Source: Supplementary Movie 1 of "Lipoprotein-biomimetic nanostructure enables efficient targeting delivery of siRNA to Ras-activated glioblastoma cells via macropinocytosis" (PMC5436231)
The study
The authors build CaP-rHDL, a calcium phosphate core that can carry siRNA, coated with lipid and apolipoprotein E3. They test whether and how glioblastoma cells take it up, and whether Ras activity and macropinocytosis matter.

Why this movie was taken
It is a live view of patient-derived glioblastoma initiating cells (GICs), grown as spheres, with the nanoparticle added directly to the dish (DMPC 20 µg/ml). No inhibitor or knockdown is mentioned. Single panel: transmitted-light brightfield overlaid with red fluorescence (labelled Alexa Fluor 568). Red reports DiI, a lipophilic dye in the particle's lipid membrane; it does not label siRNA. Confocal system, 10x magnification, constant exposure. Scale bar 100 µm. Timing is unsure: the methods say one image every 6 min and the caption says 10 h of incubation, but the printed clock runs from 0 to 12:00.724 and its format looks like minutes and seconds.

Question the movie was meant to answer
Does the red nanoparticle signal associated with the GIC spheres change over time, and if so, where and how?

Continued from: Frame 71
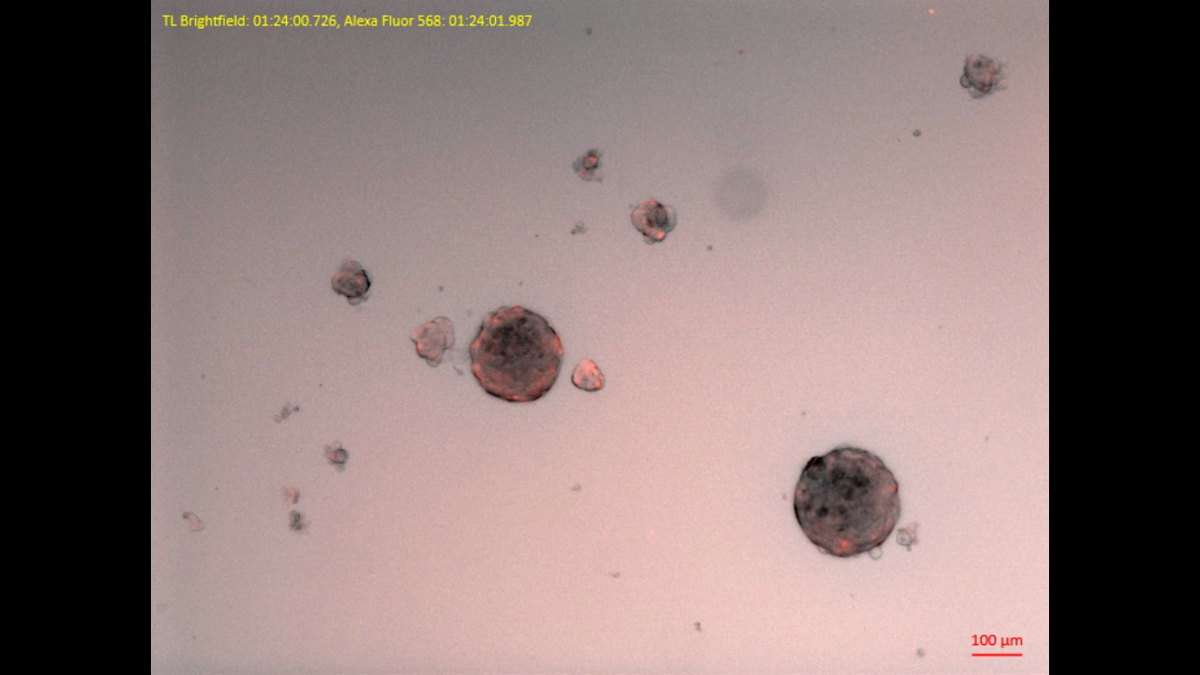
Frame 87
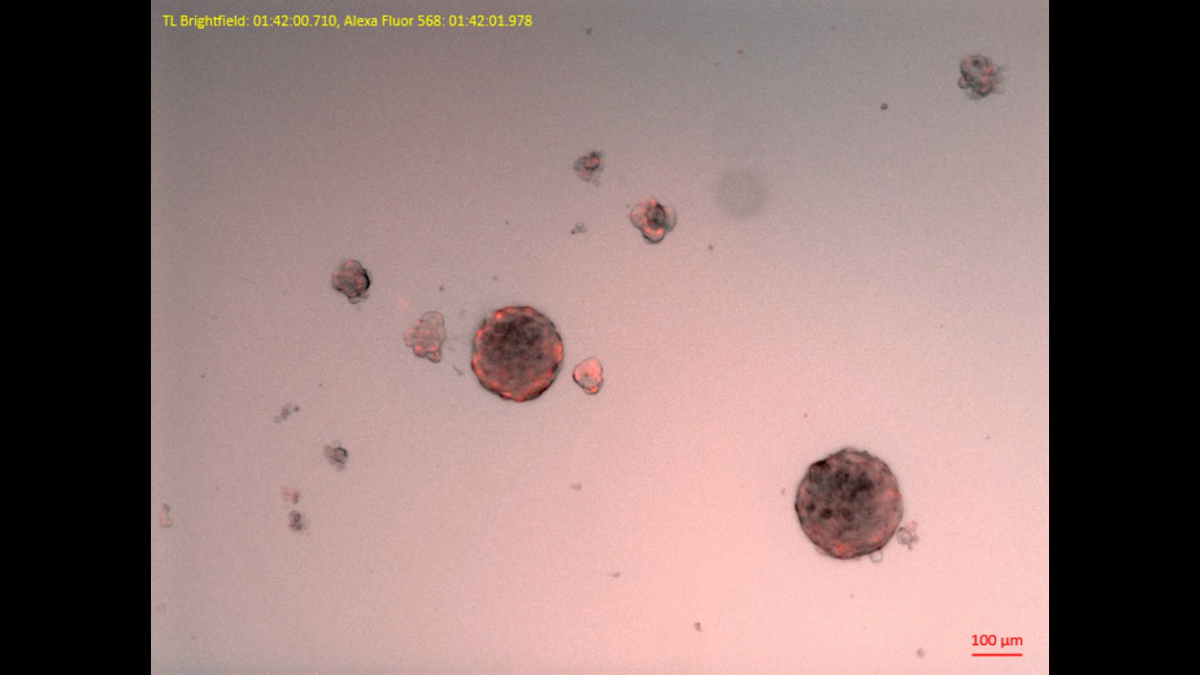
The central sphere's outer cells now carry a fuller, more continuous DiI rim, the best hint so far of net particle build-up. Its marginal patches strengthen over successive six-minute steps. The dark middle brightens too, somewhat less than the outer zone, and part of both changes is a rise in the medium. Cells over the sphere's near and far faces that keep binding or engulfing particles would add signal across the middle without particles entering deeply. Slight refocusing or the regional signal drift could contribute, and binding still cannot be told from entry.

Capture remains uneven. The outlying sphere's main focus persists with less contrast and smaller spots appear along the same edge, but stronger haze and slight rotation (its dark surface bump flattens) make these hard to interpret. The far cluster keeps its faint tint, slightly stronger against its medium, so the earlier hint of capture there has lasted.

The clusters flanking the central sphere become more lobed while keeping their foci, perhaps as cells rearrange or roll. One moves about 15 µm away, and a faint strand spans the gap throughout, possibly a cell process or matrix.

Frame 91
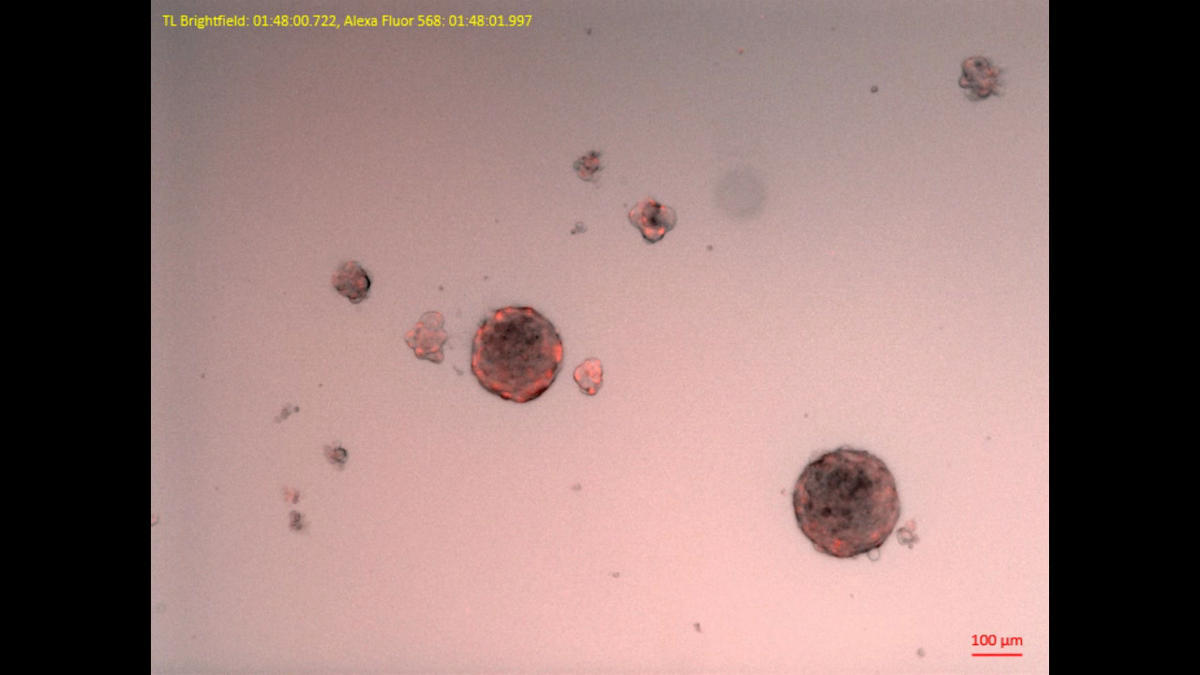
The outlying glioblastoma sphere now shows DiI in several groups of outer cells rather than mainly at one or two spots, as expected if capture is spreading around its exposed surface. Its lower-edge foci persist, and new small spots appear along the side facing the central sphere, while the surrounding haze thins slightly, so extra haze cannot explain them. The sphere also turns a little: its dark surface bump largely disappears and its lower foci shift slightly more than its outline, while nearby debris stays put. Rotation may therefore have brought labelled cells into view, and net gain here remains unproven.

The central sphere holds its fuller rim, with strong lower-margin patches, and its dark middle rises only about as much as the medium. This persistence modestly supports the build-up suggested earlier, though binding and entry still look alike. The thin strand toward its lobed neighbour is still there, fainter but continuous with both. It could be a cell process, stretched membrane or matrix, and its persistence makes passing debris less likely.

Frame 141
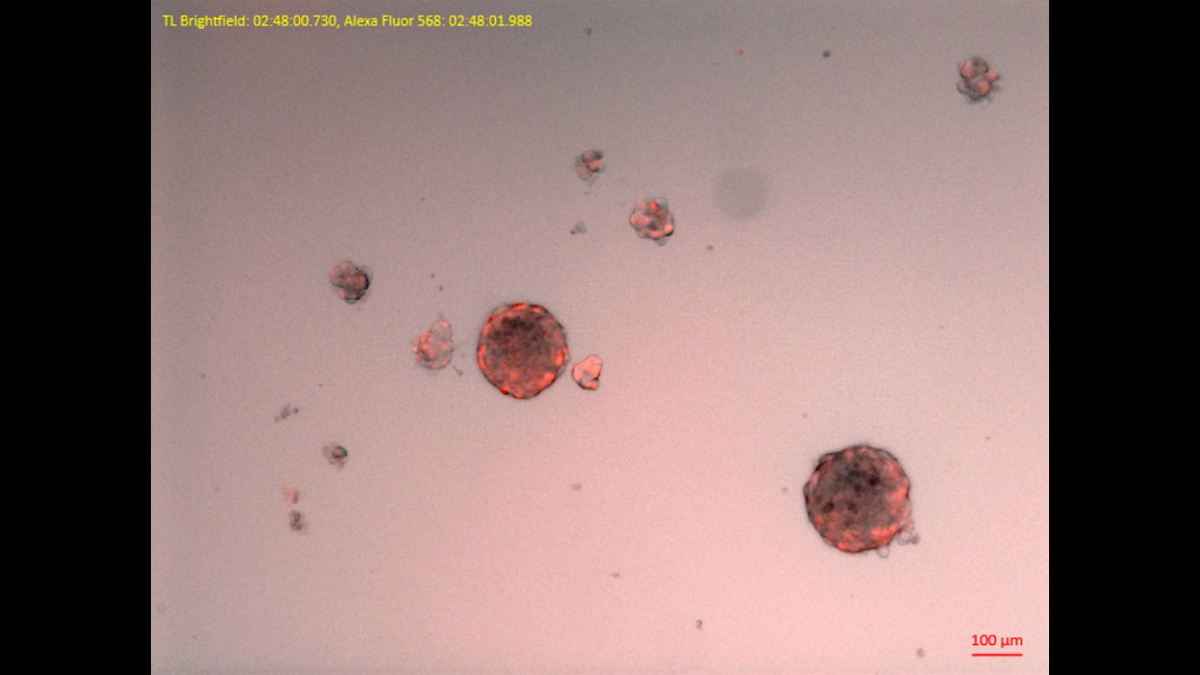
The glioblastoma cells are now building up particle lipid. Over this hour, DiI brightens in several sphere and cluster cells while the medium signal over most of the field shows no net rise. The outlying sphere gives the clearest case: patches appear on the side near the small fragment, then its lower-edge patches strengthen. Its dark interior marks keep roughly the same arrangement, so rotation is a weaker explanation than before. The central sphere's rim grows fuller, and DiI over its dark middle rises by a similar amount. Labelled cells on the near and far faces, plus out-of-focus light, could supply that, so it is not evidence of deep penetration; the middle looks dark mainly because it transmits little light.

Several rounded cells in the far cluster now carry DiI against darker medium, confirming capture there. The lobed cluster beyond the central sphere gains patches as its cells rearrange or turn, whereas some tiny fragments stay nearly grey, perhaps because they are not viable.

Gain over tens of minutes fits continued binding followed by endocytosis or macropinocytosis, but the route is unresolved. DiI may also transfer into cell membranes, so the signal need not mark intact particles.

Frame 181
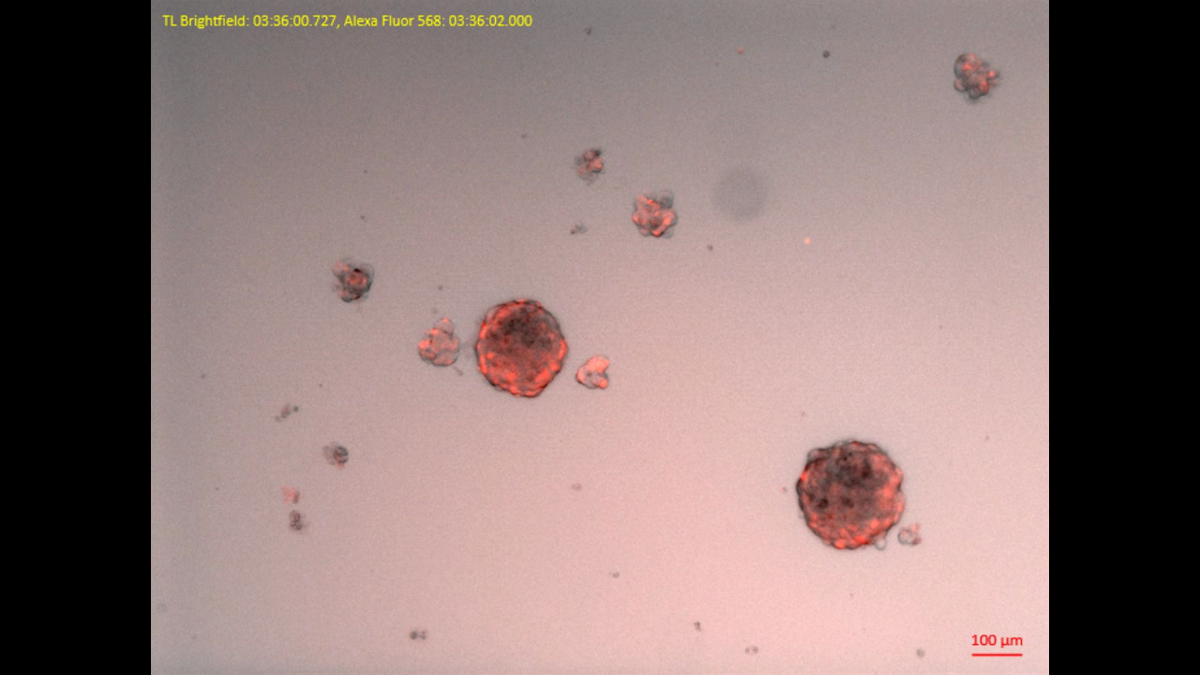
The glioblastoma cells keep accumulating particle lipid over these 48 minutes, with the gain now extending across more of each sphere's surface. In the central sphere, DiI patches fill in along the flank facing the lobed cluster and over the lower face, while its dark upper centre stays weaker. The outlying sphere gains foci on the side facing the central sphere and along its lower edge. Medium signal falls slightly, so haze cannot explain this. Signal over a sphere's face may come from cells on its near or far surface, so it does not show penetration.

Exposure alone does not predict capture: several small clusters carry bright cells beside grey, bulging lobes, and even among the tiniest fragments one is clearly labelled while a neighbour stays almost grey. Differences in receptors, macropinocytic activity or viability could cause this, and some lobes may be blebs.

The outlying sphere shifts about 15 µm and its small fragment separates slightly, while the lobed cluster tightens, through cell rearrangement or rolling. A thin strand still links that cluster to the central sphere. Some redistribution of foci may reflect turning.

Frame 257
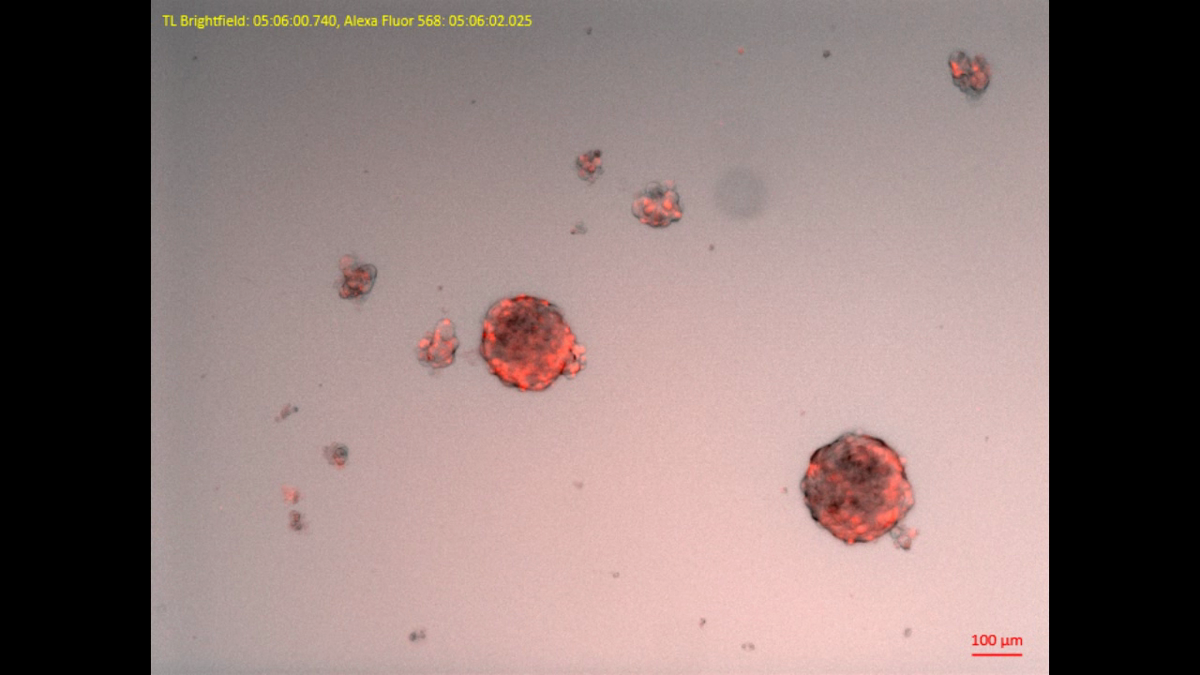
The central sphere is now capturing a neighbour, probably through cell–cell adhesion. The small DiI-bearing cluster on the side facing the outlying sphere closes its gap within about 12 minutes, then stays attached and flattens against the margin over the next hour or more. Drift or cell motility could have brought them together, but sustained contact and spreading suggest adhesion, perhaps cadherin-based; cells have not visibly mixed. The cluster's broad tint also gives way to separate foci, through rearrangement or possibly sorting of particle lipid into endosomes.

DiI continues to build up in sphere cells while the medium signal weakens. In the central sphere the gain is about three times larger on the half bearing the junction than on the opposite half, so the newcomer or turning may supply much of it. The opposite half still rises as the medium falls, which favours some real capture, and the middle brightens as well though its upper part stays weaker. The outlying sphere gains most on the side facing away from the central sphere, though turning may contribute; its small fragment now touches it. The far cluster separates into two lobes with uneven bright patches, so uptake remains variable between cells.

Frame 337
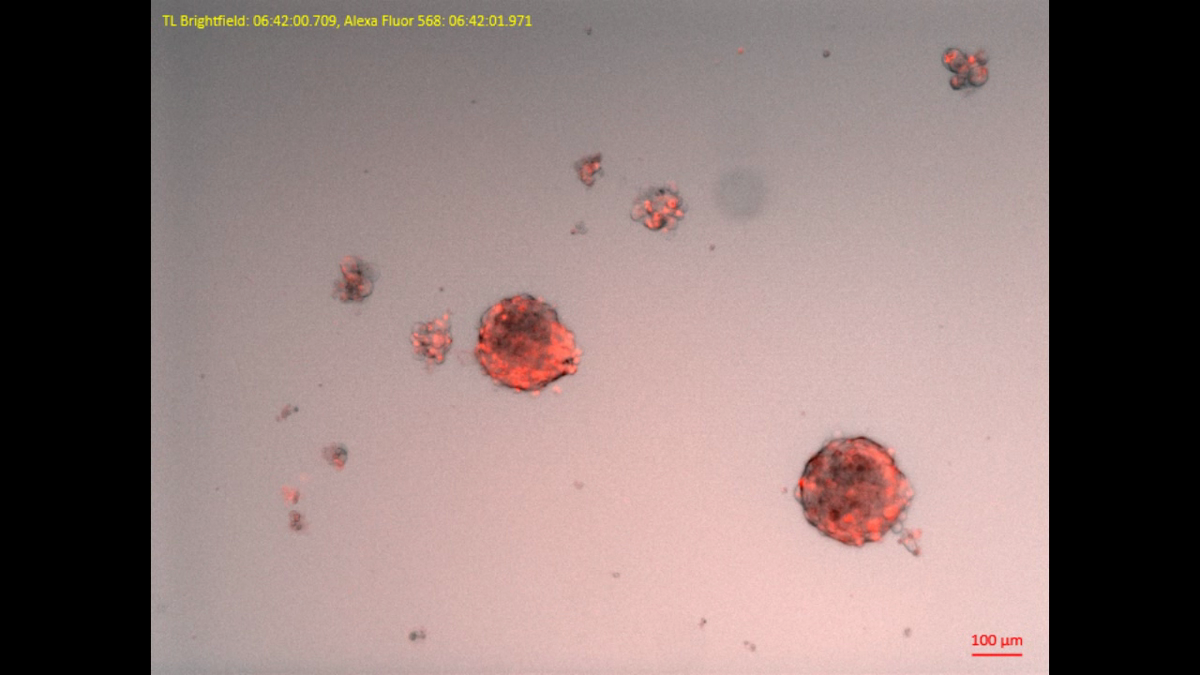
The central sphere is incorporating the captured cluster into its outer layer. The notch between them fills early in the interval, and their outlines merge into one tapered bulge that persists. Adhesion spreading the contact while cortical tension smooths the joint surface would do this, as in other merging cell aggregates, though cells are not seen crossing the boundary. The bulge and adjoining lower face form a nearly continuous DiI-rich region. This joins cells labelled beforehand with further capture, so the extra signal here is not all new uptake.

On its opposite flank, the thin strand linking the sphere to the lobed cluster now carries faint DiI of its own. It may be a cell process whose membrane holds particle lipid, or matrix with particles stuck to it.

The outlying sphere gains a bright focus on its side facing the central sphere and a more even tint across its face, but round dark spots also come into view and shift, so turning probably contributes. Both spheres' upper middles stay weaker. Its small fragment draws away, perhaps still loosely tethered, so that contact did not become a merger.

The small clusters loosen into rounded lobes that hold separate DiI patches. Weakened adhesion, blebbing or stress could explain this; particle toxicity cannot be judged without an untreated control.

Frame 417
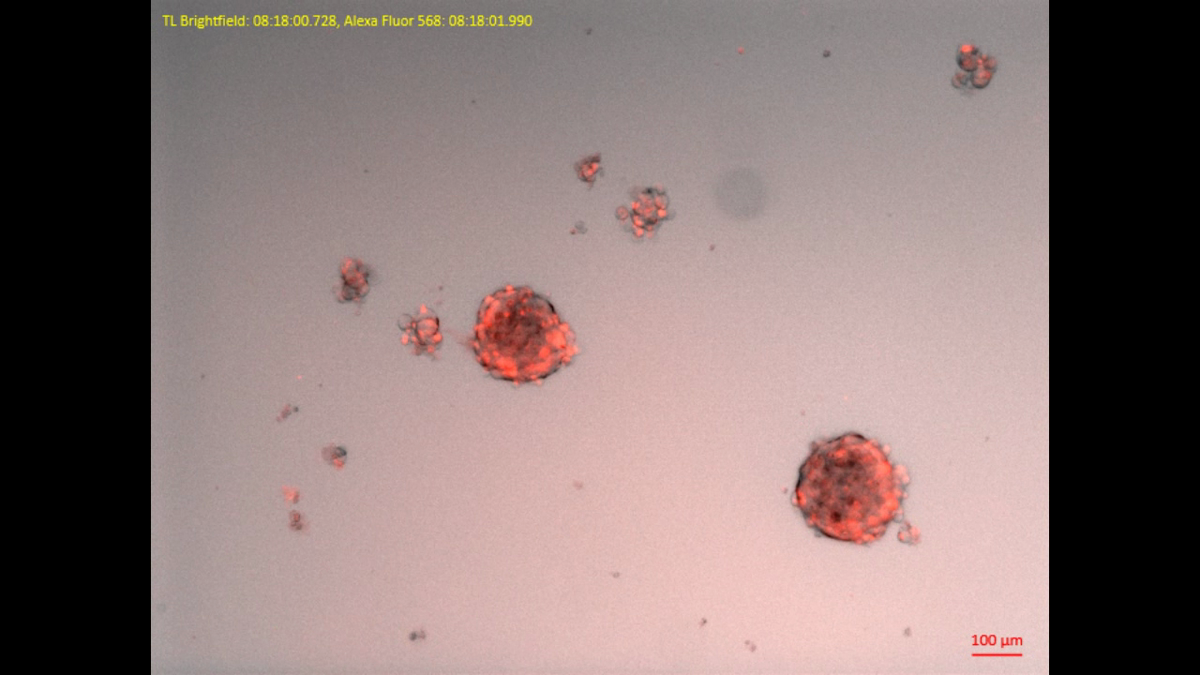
The glioblastoma cells of the central sphere now redistribute their DiI rather than add to it. The nearly continuous labelled region over the bulge and lower face breaks into separate patches and weakens beside the captured cluster, while foci appear along the upper margin facing the lobed cluster. Loss on one side almost exactly offsets gain on the other, and the sphere drifts roughly 20 µm as its surface pattern changes, so turning that carries labelled cells round explains this best. The sphere's mean DiI is level over these 96 minutes and the medium does not change, so net uptake has slowed markedly; the outlying sphere still gains slightly.

The captured cluster stays attached as a shoulder, but its tip now shows distinct rounded cells. My earlier picture of smooth merging was therefore too complete: adhesion holds, while full integration is unfinished.

The strand between the central sphere and the lobed cluster is now clearer and DiI-bearing, broadest at the sphere, as a cell process reaching across would be; stretched matrix remains possible.

Rounded cells or blebs also protrude from the outlying sphere, some bright and some weakly labelled. Its dark spots persist but change arrangement, fitting rotation. The small clusters separate further into rounded lobes, suggesting weaker adhesion or stress, with labelling still unequal between neighbours.

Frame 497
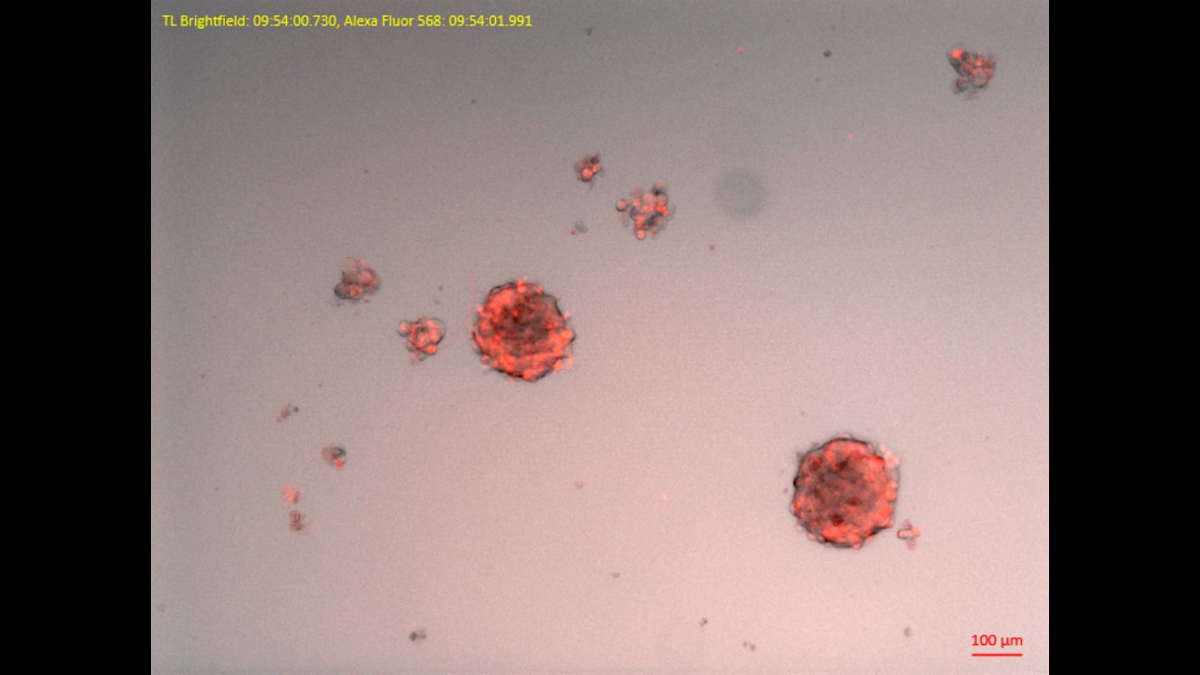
The central sphere draws its captured cluster further into its outer layer. The shoulder stays pointed for the first half hour or so, then shortens over the next hour, until the outline is nearly round with only a few rounded cells protruding. Adhesion and cortical tension would do this, although turning could hide part of the shoulder, and mixing of cells is still not shown.

DiI now forms a fuller ring around a darker middle, extending along the flank facing the lobed clusters. Medium signal barely changes and the sphere's mean DiI rises only about 5%, so slow further capture is plausible, but labelled cells carried around by the merger or by turning account for most of the change. The outlying sphere brightens along its upper flank while its dark marks shift and fewer cells protrude, again fitting rotation.

The DiI-bearing strand to the nearest lobed cluster persists, and from about 9 h 18 min a second thin labelled strand extends from the same flank into the medium. Such strands resemble the membrane protrusions that join glioblastoma cells in other work (PMC7226329), but matrix threads are not excluded.

The nearest lobed cluster and the far cluster tighten again, so their earlier loosening was not steady loss of adhesion. Another cluster broadens and looks greyer, which may reflect turning rather than lost particle lipid.

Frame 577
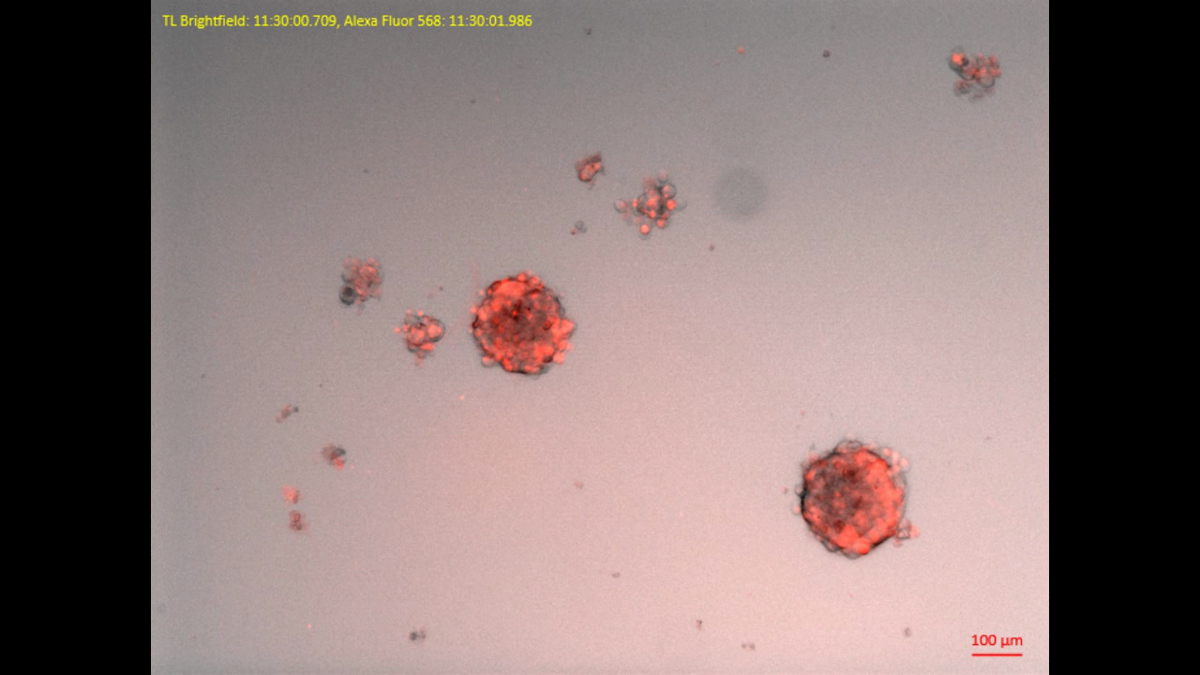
The central sphere's outer cells keep their DiI-rich layer but rearrange within it, so this interval shows more turnover of shape than clear new capture. The flank where the cluster joined bulges again within about 50 minutes, and rounded, labelled cells still stand out there. My earlier reading that this region was being drawn in was therefore too strong: the cells stay attached, but turning or loose packing exposes them again. DiI looks fuller along the upper rim, while the sphere's middle stays darker and the medium hardly changes. Slow further capture is possible, but a small drift and likely rotation could also bring labelled cells into view.

The outlying sphere moves about 15–20 µm toward its nearly stationary small fragment and ends up touching or overlapping it; whether they adhere is not shown. Its labelled area broadens on that side as its surface pattern shifts, again fitting rotation.

The lobed and far clusters loosen once more into rounded cells, some bright and some grey, so their cohesion fluctuates and their uptake remains uneven. Bright specks pass through without visibly sticking, probably particle aggregates still free in the medium.

